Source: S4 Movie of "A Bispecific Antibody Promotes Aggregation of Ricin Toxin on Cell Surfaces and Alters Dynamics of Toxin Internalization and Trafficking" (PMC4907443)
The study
The authors work with ricin, a plant toxin that binds galactose-containing receptors on cells, and with engineered camelid antibodies against it (JJX12, bispecific, and JNA6, a homodimer). They ask how these antibodies bear on the toxin's binding, uptake and trafficking in cultured human cells.

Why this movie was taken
It is the no-antibody control of a set of three late-endosome movies; the other two have JNA6 or JJX12 mixed with the toxin. Living A549 human lung epithelial cells were transiently transfected with RFP-tagged Rab7a, a late endosome marker (red), and the next day given ricin labelled with FITC (green) for 20 min at 37°C, then imaged live. Single panel, both colours overlaid. Nikon inverted fluorescence microscope, 60x objective. The caption gives a total length of 90 min, while the methods say 60 min of imaging; 23 frames, interval not stated. It is unclear whether the time zero is toxin addition or the start of imaging. No scale bar or clock.

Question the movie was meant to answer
Where is ricin in the cells over time, and does its position overlap with the late endosome marker?

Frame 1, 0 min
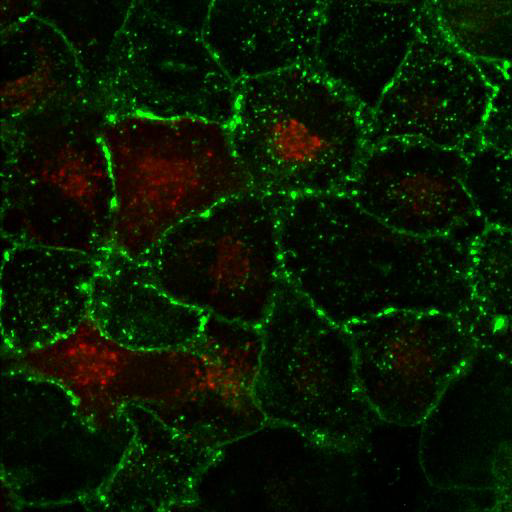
These A549 cells form a confluent epithelial sheet, and ricin enters it by binding galactose-bearing glycoproteins and glycolipids on the cell surface through its B chain. From other work, bound toxin is endocytosed by several routes into early endosomes. Most is then recycled or passed to Rab7-positive late endosomes and lysosomes, while a small fraction travels through the Golgi to the ER, from where the A chain reaches the cytosol and inactivates ribosomes. This control asks how much ricin, unhindered by antibody, reaches the Rab7 compartment, and when.

At this point ricin is still mostly at the plasma membrane: it outlines nearly every cell, with the strongest signal along cell-cell contacts, where two membranes lie side by side. Uptake has probably begun, since fine ricin puncta are scattered through many cells, though some could be on the upper or lower surface. Rab7a marks clustered, probably perinuclear endosomes in the transfected cells only, and its diffuse haze in the strongest expressers is probably cytosolic, overexpressed protein. The two labels are largely separate, apart from a small mixed patch in one elongated transfected cell, so little ricin has detectably reached late endosomes. FITC dims in acid, so ricin there may be underestimated.

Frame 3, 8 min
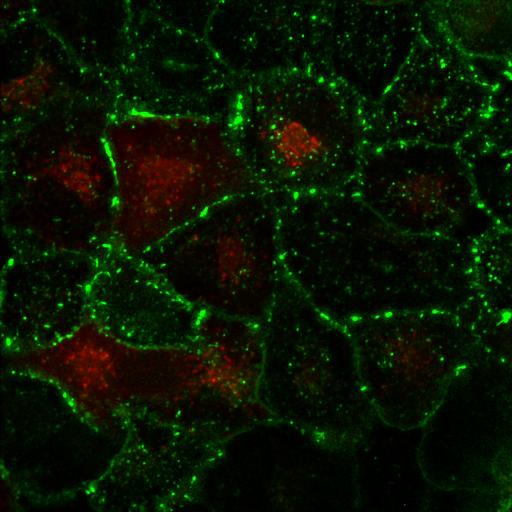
The cells are probably clearing ricin from the plasma membrane into endosomes. Along many cell-cell contacts the smooth ricin outline has become thinner and more broken, leaving bright beads, while puncta persist or stand out more clearly inside the cells. The beads may be toxin gathered in membrane folds or in endosomes just beneath the contact. Bleaching, a small focus shift or toxin release could also thin the outline, and several contacts still hold strong ricin, so clearance is far from complete.

In the brightest Rab7a cell, ricin puncta now sit closer around the compact late-endosome cluster, with a few at its edge or over it. This fits early endosomes carrying cargo inward, in other cells usually by dynein along microtubules, though no single punctum can be followed here. Most ricin remains separate from Rab7a; the mixed patch in the elongated cell persists without clear growth, so delivery to late endosomes still looks limited.

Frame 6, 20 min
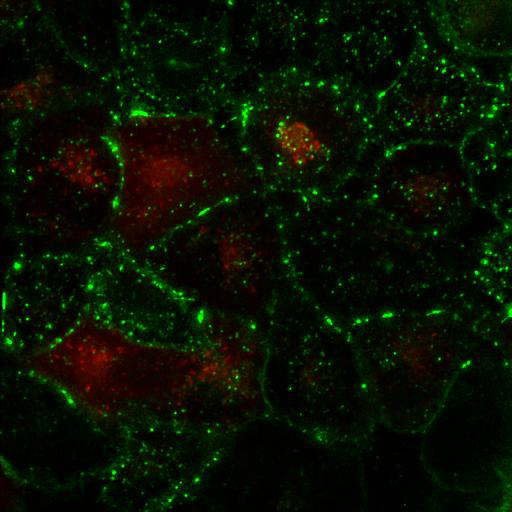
Ricin now appears to be reaching the late-endosome region in at least one cell. In the brightest Rab7a cell, puncta that had gathered around the compact cluster increasingly lie over it, and the cluster itself takes on mixed signal, building gradually through the interval. This would fit early endosomes maturing as Rab7 replaces Rab5, or ricin carriers fusing with existing late endosomes. Ricin in the nearby Golgi or recycling endosomes could also overlap in projection, so the mixing doesn't prove shared membranes.

Delivery is uneven. The elongated cell shows a few brighter mixed puncta in its existing patch, and the cell below the broad, diffusely labelled one carries a bright mixed punctum in its Rab7a cluster. The transfected cell on the broad cell's other side still has only a few small ricin puncta among many Rab7a endosomes without it. That difference argues against a uniform drift in label balance.

Many contacts have broken further into beads and short segments, consistent with continuing uptake. Fine detail stays sharp through the interval, so focus loss is an unlikely cause, though FITC bleaching or release of toxin may contribute. Several contacts still hold strong ricin, so a large surface or near-surface pool remains.

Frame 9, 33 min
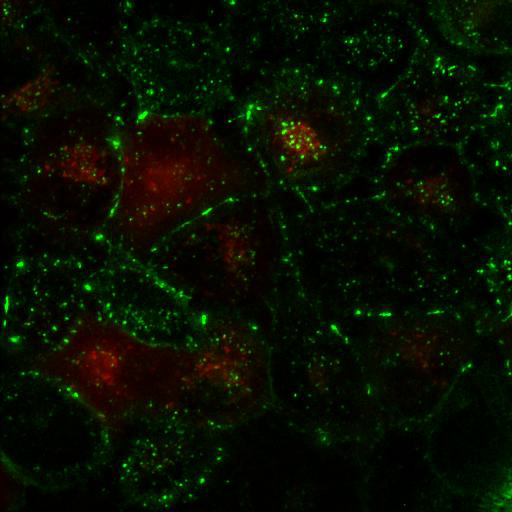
Ricin is now entering the late-endosome region in more cells. The transfected neighbour of the broad, diffusely labelled cell, which held only a few puncta at 20 min, carries more among its Rab7a endosomes, and puncta have brightened over or beside the fainter cluster in a cell on the far side of the brightest one. The broad cell itself now holds scattered mixed puncta against its diffuse Rab7a. In the brightest Rab7a cell, the mixed haze has resolved into many distinct ricin puncta over the cluster, with Rab7a between them. That suggests ricin occupies only some compartments there, possibly early endosomes, recycling endosomes or Golgi packed alongside Rab7a membranes. Cells probably lag one another because their uptake or transport rates differ.

In the elongated cell, scattered Rab7a endosomes at one end give way to a tighter cluster with a few ricin puncta, which fits inward transport. The outer margin of that end also starts to draw in from about 29 min, and a dark space opens at a corner of the broad cell, the first signs that the sheet is loosening. Ricin keeps thinning along many contacts, and since detail is still sharp, uptake, bleaching, toxin release or parting of the membranes explains this better than focus. Strong segments remain, so surface clearance is incomplete.

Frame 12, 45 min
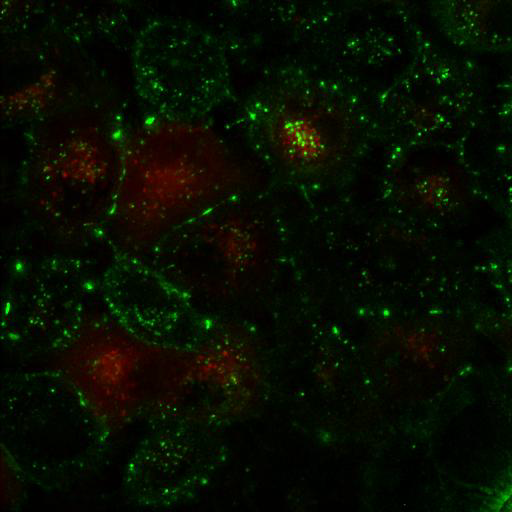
Ricin is concentrating further in the perinuclear region, while the pool at cell contacts continues to shrink. In the brightest Rab7a cell, the separate ricin puncta draw together into larger, bright clumps over one side of the late-endosome cluster. This could reflect endosomes fusing, or carriers crowding together near the microtubule-organizing centre, too closely to resolve. Rab7a membranes without obvious ricin still lie between and beside the clumps, so the overlap remains partial. Because FITC dims in acid, such bright ricin probably sits in only mildly acidic compartments, such as early or recycling endosomes or Golgi, though a large ricin load could also keep a late endosome bright.

The cell with the fainter cluster also ends with a tighter group of ricin puncta over Rab7a, whereas the cell below the broad, diffusely labelled one changes little.

The sheet is also coming apart. The untransfected cell next to the broad one changes from an angular outline shared with its neighbours to a rounded outline of its own, the untransfected oval cell does the same, and dark gaps open at their corners, one crossed by a thin ricin-bearing strand that is probably a retraction fibre. Contacts that fade to isolated beads here may therefore be parting as well as internalizing ricin. Bleaching adds to the wider dimming, and slight loss of focus begins, but neither would reshape individual cells.

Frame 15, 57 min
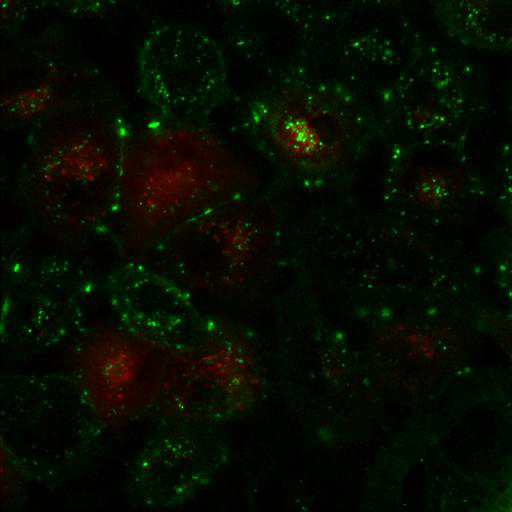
Ricin keeps gathering in the perinuclear region. In the brightest Rab7a cell, its clumps merge into a denser central mass with more mixed signal around it. Endosome fusion or tighter packing near the microtubule-organizing centre could explain this, and Rab7a membranes with little visible ricin still flank the mass. At the end of the elongated cell with strong, diffuse Rab7a, mixed puncta gradually appear over the compact cluster, so late endosomes there are probably receiving toxin too. That cell now looks more like two adjoining cells, so the earlier contrast between its ends may reflect different cells. Untransfected cells also hold ricin beside the nucleus, so Rab7a overexpression isn't required for inward transport.

Retraction continues. The diffusely labelled end of the elongated pair draws its outer margin steadily inward, the rounded untransfected cell shrinks slightly, and dark spaces widen between neighbours, leaving bright ricin beads near the former contacts. Light, handling or toxin stress could make cells pull in like this; with no toxin-free control in view, it doesn't show intoxication. Contacts lose more ricin, consistent with uptake plus bleaching, but parting membranes and a gradual loss of focus now contribute too.

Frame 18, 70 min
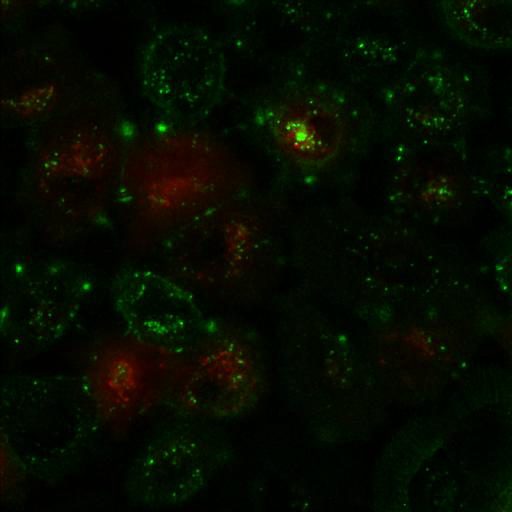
Ricin is now consolidating beside the nucleus rather than spreading to new sites. In the brightest Rab7a cell, the dense mass tightens into one rounded core ringed by separate puncta, consistent with endosome fusion or tight clustering. Rab7a membranes with little ricin still flank it, so overlap stays partial. In the untransfected oval cell, scattered puncta gather into a compact juxtanuclear band, again showing that this inward gathering does not need overexpressed Rab7a. Golgi or recycling endosomes could be the destination there, but neither is labelled.

In the cell below the broad, diffusely labelled one, Rab7a endosomes draw into a narrower cluster with ricin puncta among them. The neighbour on the broad cell's other side instead collects fewer, larger puncta at the edge of its Rab7a cluster, closer to association than full mixing.

The cells keep pulling in: the diffusely labelled end of the pair retracts a little further, and the dark space between the oval cell and the broad cell widens. Contacts keep losing their continuous ricin line, and on one the remaining beads become short parallel bars, probably folds or retraction fibres where two edges are parting. Several other beads blur, so focus drift explains part of the apparent surface loss.

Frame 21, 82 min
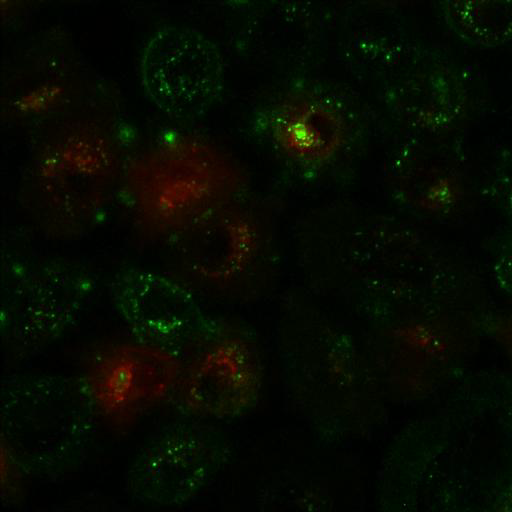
Ricin is still being compacted beside the nucleus, with partial Rab7a overlap. In the untransfected oval cell, the band of puncta condenses by 82 min into a denser, nearly continuous bar. Fusion or tight packing of recycling endosomes or late endosomes could produce this, as could arrival in the Golgi. The core in the brightest Rab7a cell stays in place and becomes broader and more irregular, with mixed signal at its edge, against a now clearer nucleus that excludes both labels. In the diffusely labelled end of the elongated pair, ricin forms a small core within the Rab7a cluster, the closest association yet in that cell.

In the cell below the broad one, Rab7a endosomes and a few ricin puncta now form a crescent around the nucleus, so the narrowing I described at 70 min was not lasting inward clustering. Endosomes may have redistributed, or a different focal plane may reveal the nuclear rim. The parallel bars at one contact blur away by 78 min, as other surface beads soften, so focus again limits any claim of continued uptake.

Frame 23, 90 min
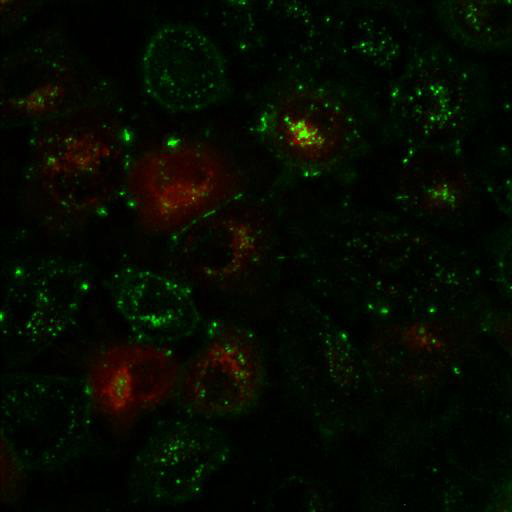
The cells hold most of their remaining bright ricin beside the nucleus after 90 min, with beads and a few short segments left at their surfaces. Little changes up to 86 min; then, by 90 min, puncta and beads sharpen across the whole sheet, too widely and abruptly for trafficking, so a focal-plane change is the likely cause. The contact between the broad, diffusely labelled cell and the one below regains a thin ricin line with short bars, so some near-membrane toxin there had only left focus. Most original contact lines do not return, however. Ricin at their sites stays about 85% below its starting level, against about 35% for ricin around the brightest cell's late-endosome cluster, so surface depletion is largely real, through uptake, toxin release or parting contacts as well as bleaching.

The gaps and rounded outlines also survive refocusing, so the cells have truly retracted.

The core in the brightest Rab7a cell now looks elongated and lobed but stays dense, and the untransfected oval cell's bar loosens at its edges around a persistent clump. Crowded, separate carriers become more likely, though fusion remains possible. Fine ricin puncta again show among Rab7a membranes in the broad cell and in its neighbour's crescent. Overall, ricin gathers near the nucleus with partial Rab7a overlap; the ricin outside Rab7a probably includes early or recycling endosomes or Golgi, which are unlabelled here.

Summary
Ricin binds galactose-bearing surface molecules through its B chain, and A549 cells endocytose it. From other work, most is recycled or sent toward lysosomes, while a little travels through the Golgi to the ER. At 0 min ricin outlined the cells, with scattered puncta and little Rab7a overlap. By 20 min the outlines had broken into beads, and ricin lay over the late-endosome cluster of the brightest Rab7a cell. By 33 min other transfected cells carried puncta among their Rab7a endosomes, and by 45 min the brightest cell's puncta had clumped. From 57 to 82 min ricin gathered further beside nuclei, including in untransfected cells, probably through inward transport of endosomes. From about 29 min cells also began to pull in, and by 45 min some had rounded and gaps had opened. At 90 min refocusing sharpened puncta and restored one contact's ricin line, but most contact lines stayed lost and the gaps stayed open. Surface depletion was therefore largely real: over half the contact signal went by 33 min, while focus was still sharp. Uptake, toxin release and bleaching probably share in it, with parting contacts adding later. All times assume a 90 min movie.

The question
The movie answers this partly. Ricin's visible distribution moves from mainly cell contacts (0 min) to puncta and beads (20 min), then to juxtanuclear clusters (45–90 min), while some stays at or near the surface. Over the brightest cell's Rab7a cluster, ricin starts about level with its surroundings, is two to three times brighter by 16–25 min and about four times by 90 min. Overlap spreads to other cells by 33 min but remains partial, with ricin-rich and Rab7a-rich areas side by side. In fixed Vero cells, ricin without antibody also showed only minimal Rab7 overlap at 30 and 90 min (PMC4779987). Projected overlap cannot prove shared membranes, and acid-dimmed FITC may hide ricin in late endosomes. Focus drift after 33 min, unlabelled compartments and uncertain timing prevent firm rates. Contact loss, inward gathering and partial Rab7a overlap also appear in the two antibody movies, so single fields cannot show an antibody effect.

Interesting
1. Ricin collects beside the nucleus where Rab7a is sparse, and in the untransfected oval cell (70–90 min). This could be Golgi or recycling endosomes. In the companion no-antibody movie with a trans-Golgi marker, ricin gathers progressively over or beside that marker, which favours Golgi for part of it. I am confident of the gathering, less so of the compartment. Golgi and Rab11 markers together with Rab7a, and a pH-insensitive ricin dye, would test it.

2. Transfected cells differ: the brightest punctate Rab7a cell accumulates much ricin, while the broad, diffusely labelled cell shows only fine puncta, visible from about 29 min. Receptor density, uptake or Rab7a overexpression could explain this. The difference is clear, its cause is not. Surface-lectin staining and endogenous Rab7 labelling, scored across many cells, would help.

3. The broad cell, the elongated pair and untransfected cells end with smaller, rounder profiles that persist after refocusing, so I am fairly confident of retraction. The cause is open. Cells also round strongly in the companion movie with JJX12, so unhindered toxin need not be the only cause; light or handling stress could be. Toxin-free and catalytically inactive ricin controls under identical light, with a protein-synthesis assay, would separate these.

